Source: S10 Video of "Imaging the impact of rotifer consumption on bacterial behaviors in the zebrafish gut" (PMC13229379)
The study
The authors raise zebrafish larvae germ-free, colonise them with a single fluorescent strain of gut bacteria, give some of them UV-treated rotifers as food, and use light sheet fluorescence microscopy in live, anaesthetised larvae to compare the bacteria in fed and unfed guts.

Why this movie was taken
It is an unfed control for the Vibrio experiments. Wild-type larvae were inoculated with Vibrio ZWU0020, a zebrafish gut isolate, at 5 or 6 days post-fertilization and imaged the next day. The bacteria constitutively express GFP, shown here in grey; gut mucus and other tissue can add autofluorescence. There is one panel, a single optical plane that the caption places in the midgut region (the related still, Fig 3A, is labelled anterior gut). Frames were taken at 50 per second, 0.02 s apart, for 2 s; the clock is printed in the frame. Scale bar 100 µm.

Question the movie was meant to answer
How are the Vibrio arranged in the gut of an unfed larva, and what, if anything, do they do over two seconds?

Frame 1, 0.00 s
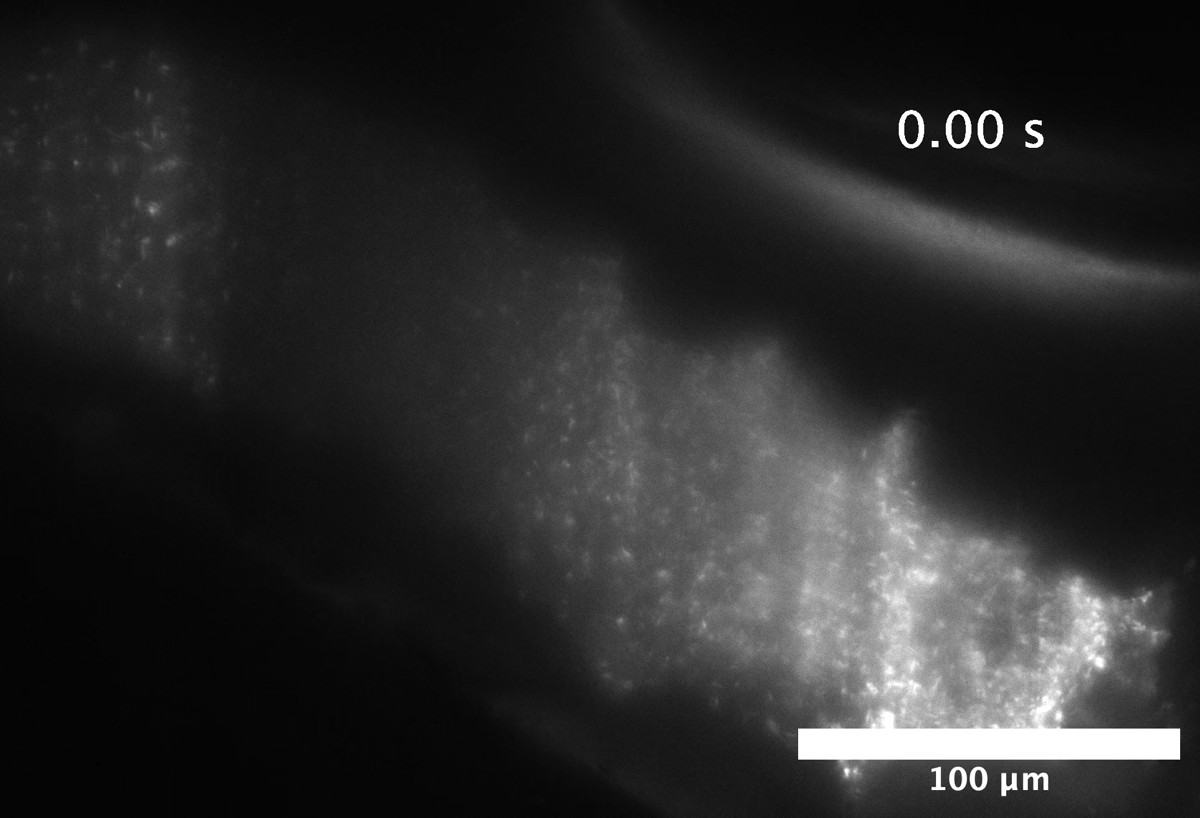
The gut of a larval zebrafish is a fluid-filled tube lined by a folded, mucus-coated epithelium, and muscle around it mixes and expels the contents. Here its only intended resident is Vibrio ZWU0020, whose constitutive GFP reports where the cells are, not their activity. In earlier work on unfed larvae, this strain lives mostly as single, fast-swimming cells driven by a flagellum, and swimming helps it hold its place against gut flow. At 50 frames per second, the movie can test whether individual cells swim here, or are stuck or carried by the gut. Without rotifers, it gives the baseline for judging how food changes that behaviour.

At the start, Vibrio occupy the lumen as many separate specks, some short and rod-like, with no single compact aggregate dominating. They crowd together at the brighter end, where individuals merge into haze, probably from neighbours above and below the plane. The population's pointed outline suggests bacteria filling recesses between epithelial folds, while the unlabelled wall stays dark. Few cells are resolved in the dim middle stretch, but its straight edges suggest uneven light-sheet illumination, so it may not be empty. The smooth curved band outside the lumen is probably autofluorescent host tissue. One frame cannot show swimming.

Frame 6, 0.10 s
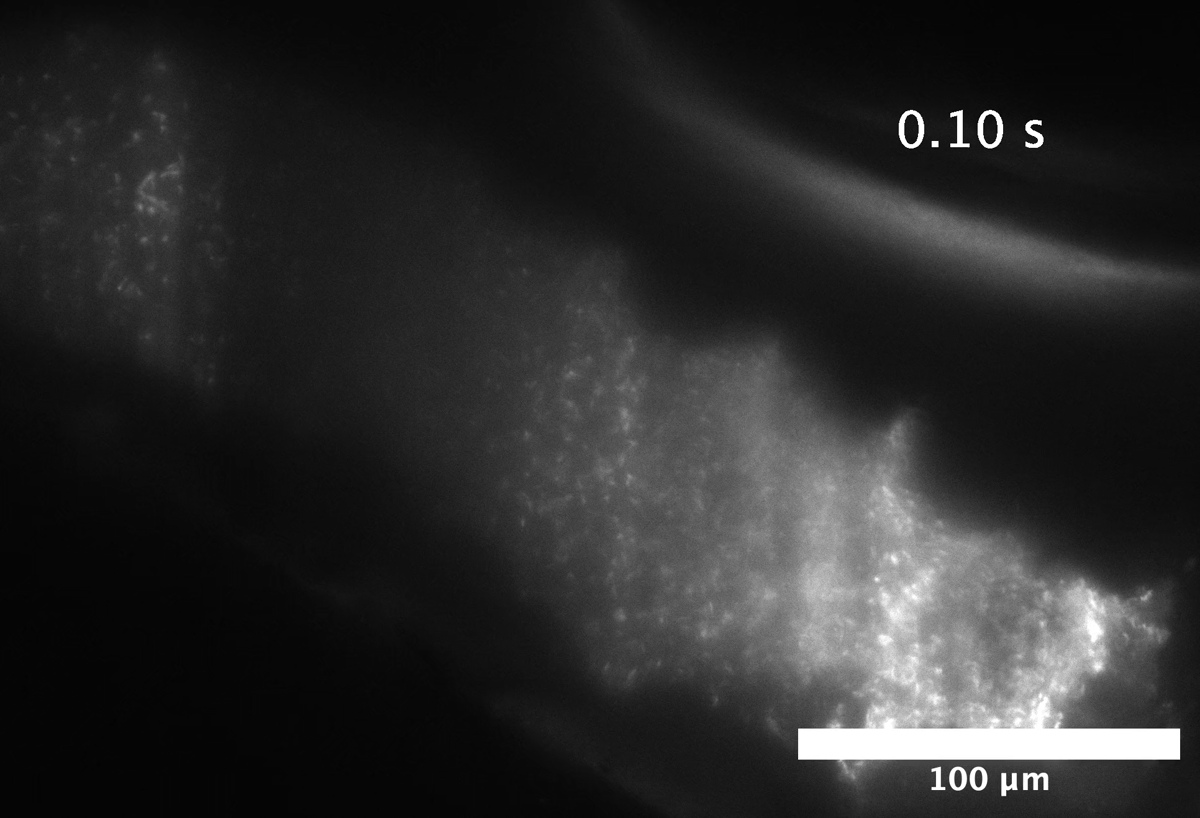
Many Vibrio are swimming: within a tenth of a second, individual cells change position and neighbours rearrange, while the folded gut outline and the autofluorescent host band hold still. A contraction or bulk flow should carry nearby cells together, but no shared drift is evident, so self-propulsion by the flagellum is the better explanation. Diffusion alone would move a micron-sized cell well under a micron in this time. Cells also brighten and fade, probably as they cross the thin light sheet, so paths are hard to follow for long.

Not every cell need be swimming. The bright group in the recess at the crowded end keeps its outer edge, but the specks composing it change about as fast as those in the open lumen, so its fixed outline is not evidence of attachment. In the sparser region, one small sharp speck stays within about a micrometre of its place while its neighbours move: a slow or attached cell, or perhaps an autofluorescent particle. A few bright cells there briefly form an arc, more likely a chance encounter than an aggregate. The dim stretch keeps its straight edges while cells move beside it, which strengthens the uneven-illumination reading.

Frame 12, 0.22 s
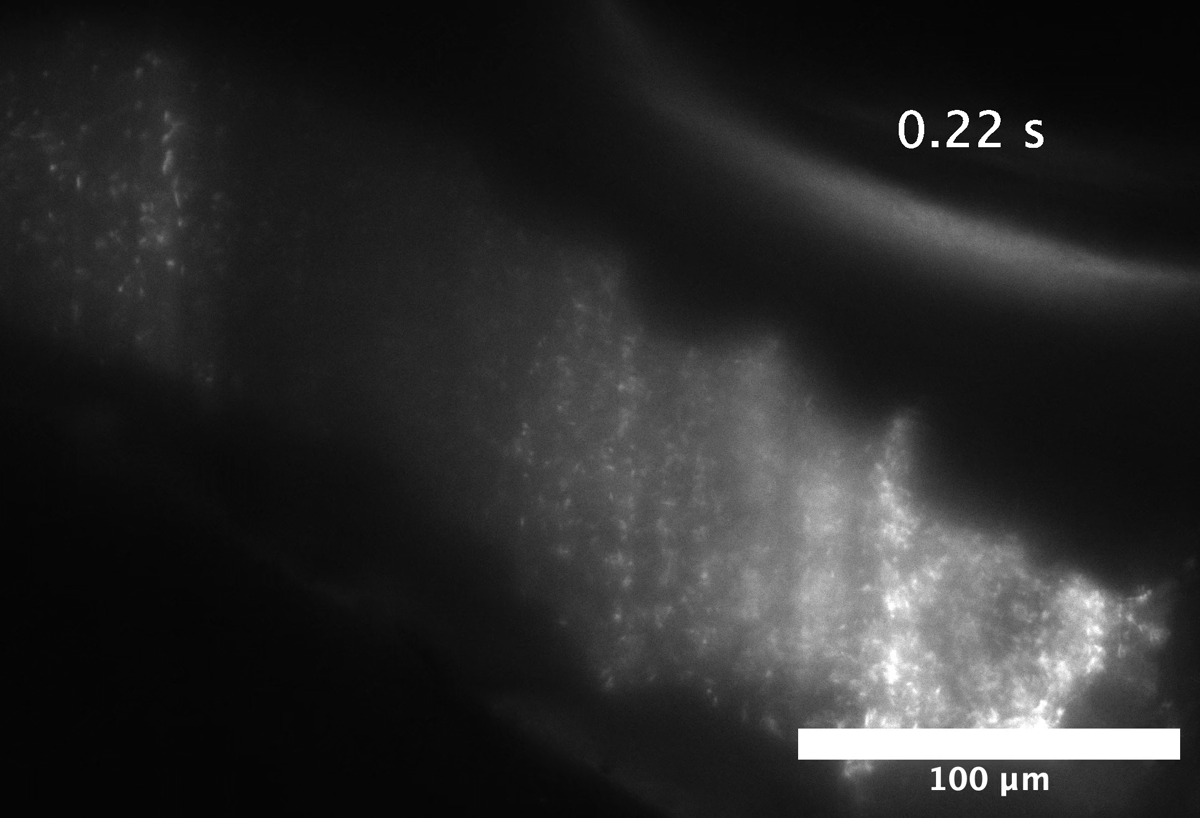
The Vibrio keep swimming and mixing without the population going anywhere: most cells trade places over 0.12 s, while the lumen outline, the recesses and the overall gradient of crowding stay put. The arc of cells in the sparse region has broken up within a few hundredths of a second, as expected of a chance encounter and not of cells bound together.

A few cells do stay. A long rod, about 6 µm, appears near the arc's old site and keeps its place and tilt to within 1–2 µm from 0.16 to 0.22 s, so it is probably one slow or pausing cell lying in the plane and not a swimmer smeared by the exposure. Others line up near it only briefly. The sharp speck noted earlier has also kept its position since the start, a second candidate for a slow or attached cell.

At the crowded end, bright patches persist although the specks composing them keep changing, so much of their stability probably reflects steady occupancy, with cells replacing one another. The straight bright stripe there is probably uneven illumination too. No gut contraction or bulk flow is visible.

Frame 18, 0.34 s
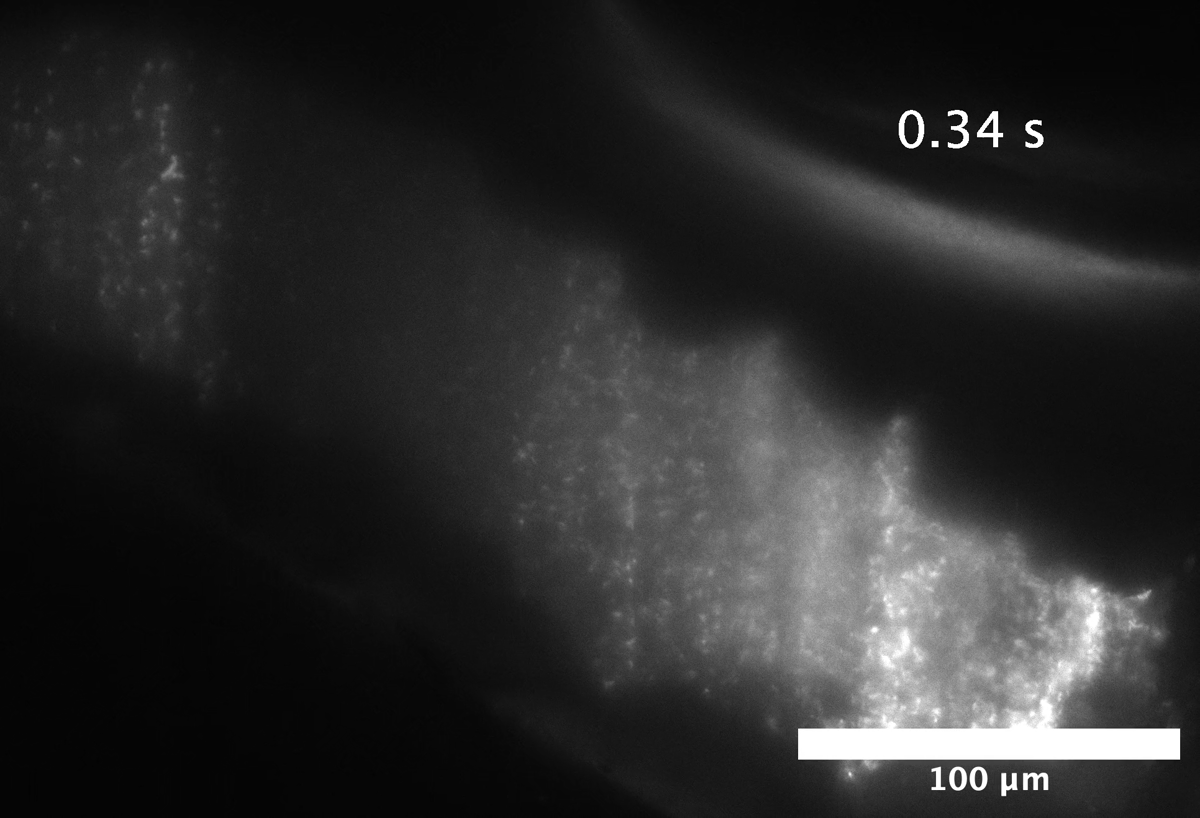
The Vibrio keep swimming as individuals, and the population still holds its place: most specks are reshuffled from one moment to the next, with no common direction, while the folded gut outline stays nearly still. At the far recess, the cells now form a narrower, more continuous bright rim against the boundary, visible for the last several hundredths of a second. Swimming bacteria in general tend to collect at surfaces they run into, so this may be cells held briefly along the mucus-coated wall. Attachment or overlap within the light sheet could look the same, and single cells are too crowded there to tell.

In the sparse region, the long rod is the exception: it stays within about 2 µm of its site until 0.32 s, tilting slightly, while its neighbours come and go. The small branched shape at 0.34 s is probably this rod met by a second cell. That makes a brief contact likely and an aggregate unlikely. The strip there is brightly lit, which makes the rod easy to follow but does not explain its staying put.

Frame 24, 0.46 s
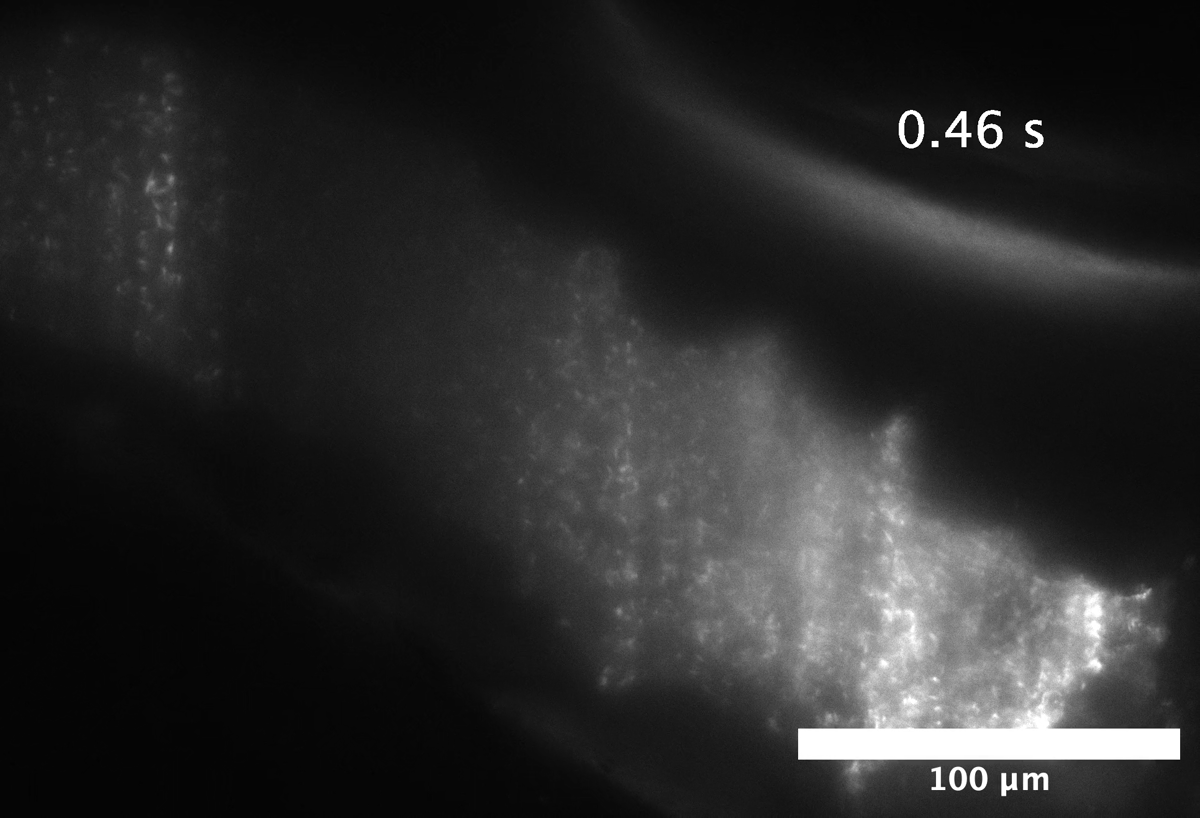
The Vibrio remain a swimming, well-mixed population, and one of them now seems to dart. In the sparse region, the long rod leaves its brief partner at about 0.36 s, slides roughly along its own axis for some 8 µm by 0.42 s, and stops again. If it is one cell throughout, as its length and unbroken path suggest, it paused for about 0.2 s, ran at over 100 µm/s and paused once more, which fits flagellar propulsion and not a current. Other cells gather around it into a loose loop by 0.46 s. Elsewhere, specks are reshuffled while the gut outline barely moves and no shared drift appears.

The thin projection just beyond the bright rim of the far recess keeps its shape throughout, while nearby specks change. This makes it a better candidate than the rim itself for attached or trapped cells, although autofluorescent mucus could look the same. The rim also persists, but its bright points shift, so cells may be coming and going along the boundary.

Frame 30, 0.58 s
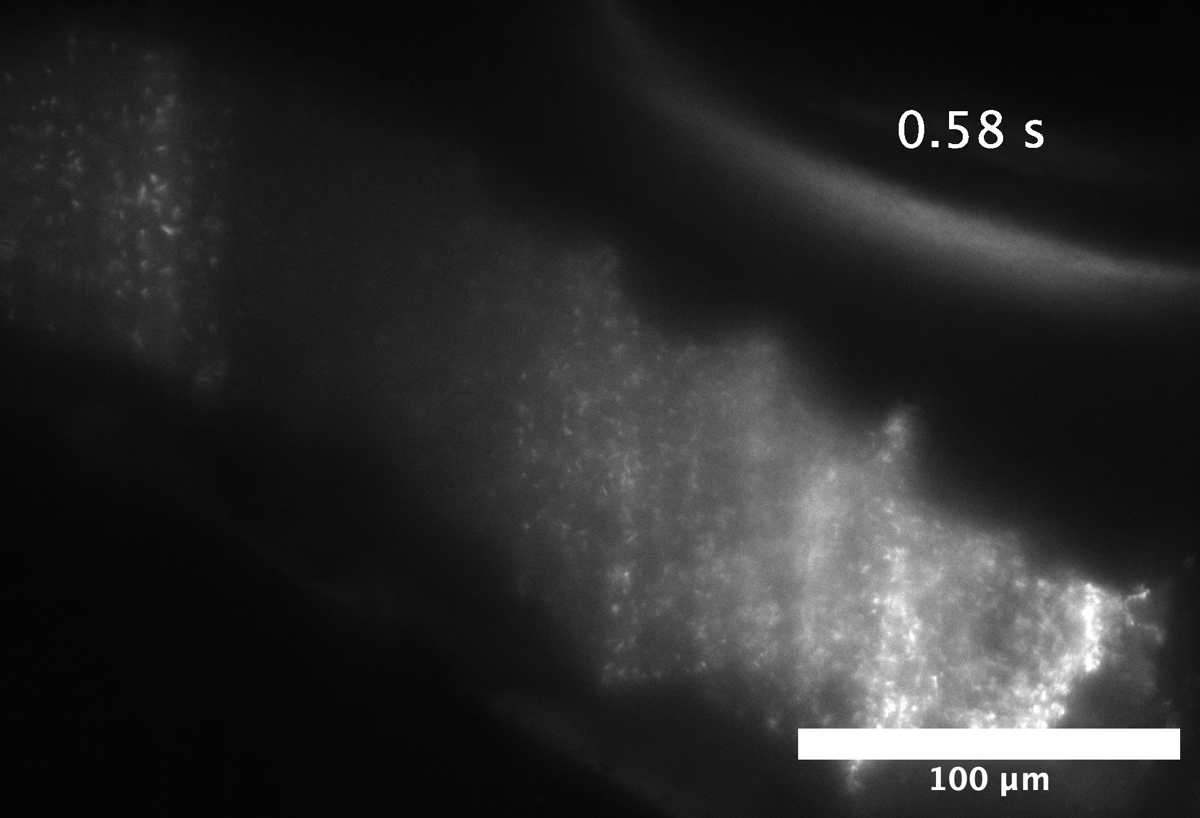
The Vibrio keep swimming without any net movement of the population. The loose loop in the sparse region has come apart within about a tenth of a second, leaving separate short rods pointing in different directions, as independent swimmers passing close together would. The long rod stays behind, within about 2 µm of where it stopped, so its partners met it only in passing. The gut outline shows no sign of a contraction.

Inside the crowded end, a rounded, dimmer pocket beside the bright rim persists while cells around it are reshuffled. Its shape does not match the straight illumination stripes, and its centre stays about a fifth dimmer than its surroundings, so fewer bacteria probably occupy it. In the depth series of what appears to be the same gut (S8 Video), the same dim spot opens, a few planes away, into a round dark bulge ringed by Vibrio. The pocket is therefore probably the tip of an epithelial fold lying just out of focus, with a thinner layer of bacteria over it. The thin projection beyond the rim also keeps its shape, consistent with trapped cells or autofluorescent mucus.

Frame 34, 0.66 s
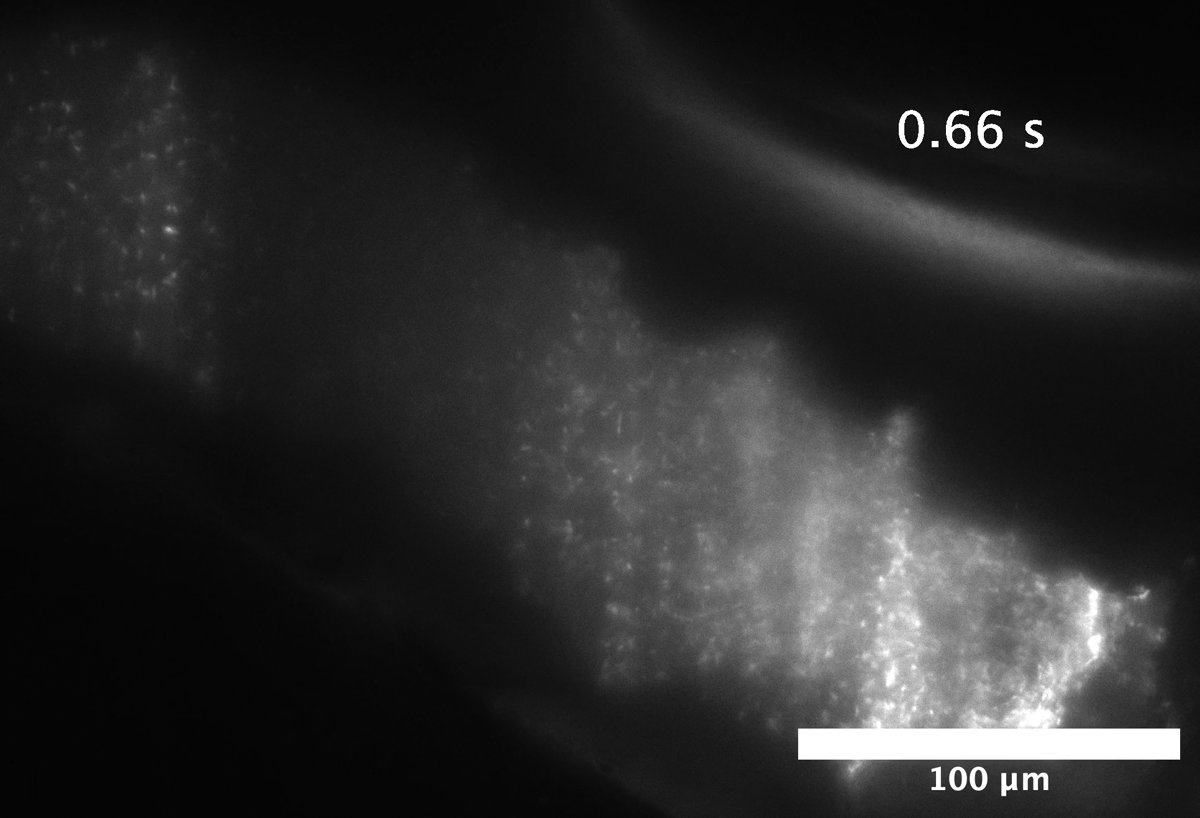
The Vibrio population keeps mixing in place, but its members do not all move at the same pace. In the sparse region, one bright rod stays within about a micrometre of its position for the full 0.08 s, although its apparent orientation shifts, while many of its neighbours are rearranged. It may be pausing or turning, swimming mostly through the plane, or not swimming at all; this interval is too short to say which. Its staying put while others move is further evidence against a current carrying the cells along.

At the crowded end, the bright rim of the far recess narrows again into an almost continuous line, as it did earlier, so this looks like fluctuating crowding along the boundary and not steady build-up. The dimmer pocket beside it persists, its edges blurred by shifting cells, so fewer bacteria there remains plausible, though it need not be wholly closed to them. The gut outline shows no contraction.

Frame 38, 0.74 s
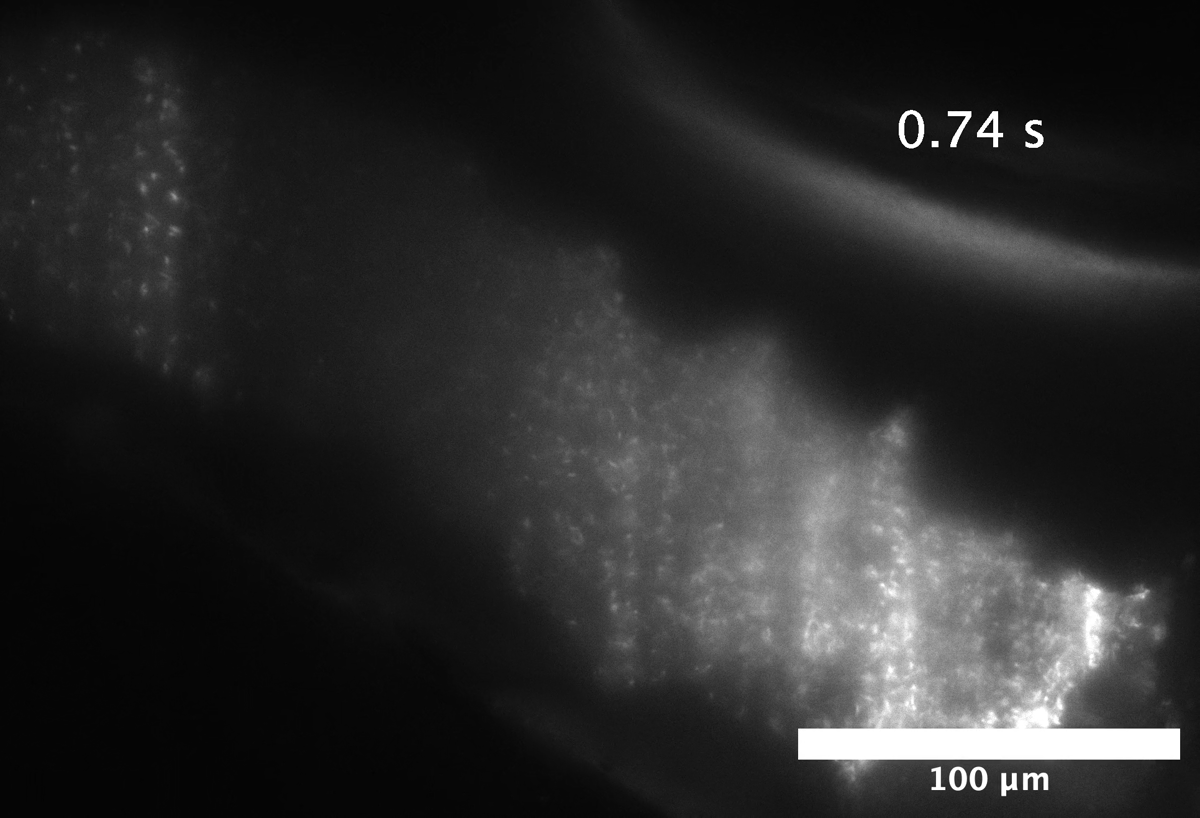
The Vibrio at the crowded end pass through brief groupings that do not hold together. A branched chain of bright cells below the pointed recess breaks into separate specks within about 0.04 s, while the recess itself keeps its outline. That is too quick for a bound aggregate coming apart on its own, and fits swimmers crossing paths or leaving the light sheet.

The bright rim of the far recess stays tight and becomes more even, about 6–7 µm wide. Its specks still turn over, so it is kept up by exchange and not by a fixed layer of cells. The dim pocket beside it stays in place while its edges shift and bright specks skirt them, as expected if a fold lies just beneath them.

In the sparse region, a bright cell remains at the slow rod's position in every frame, within about 2 µm, so it is probably the same cell. A sharp speck about 6 µm away is just as steady. Most other cells have rearranged around both, so a few slow or attached cells share the lumen with the swimmers. The gut shows no contraction.

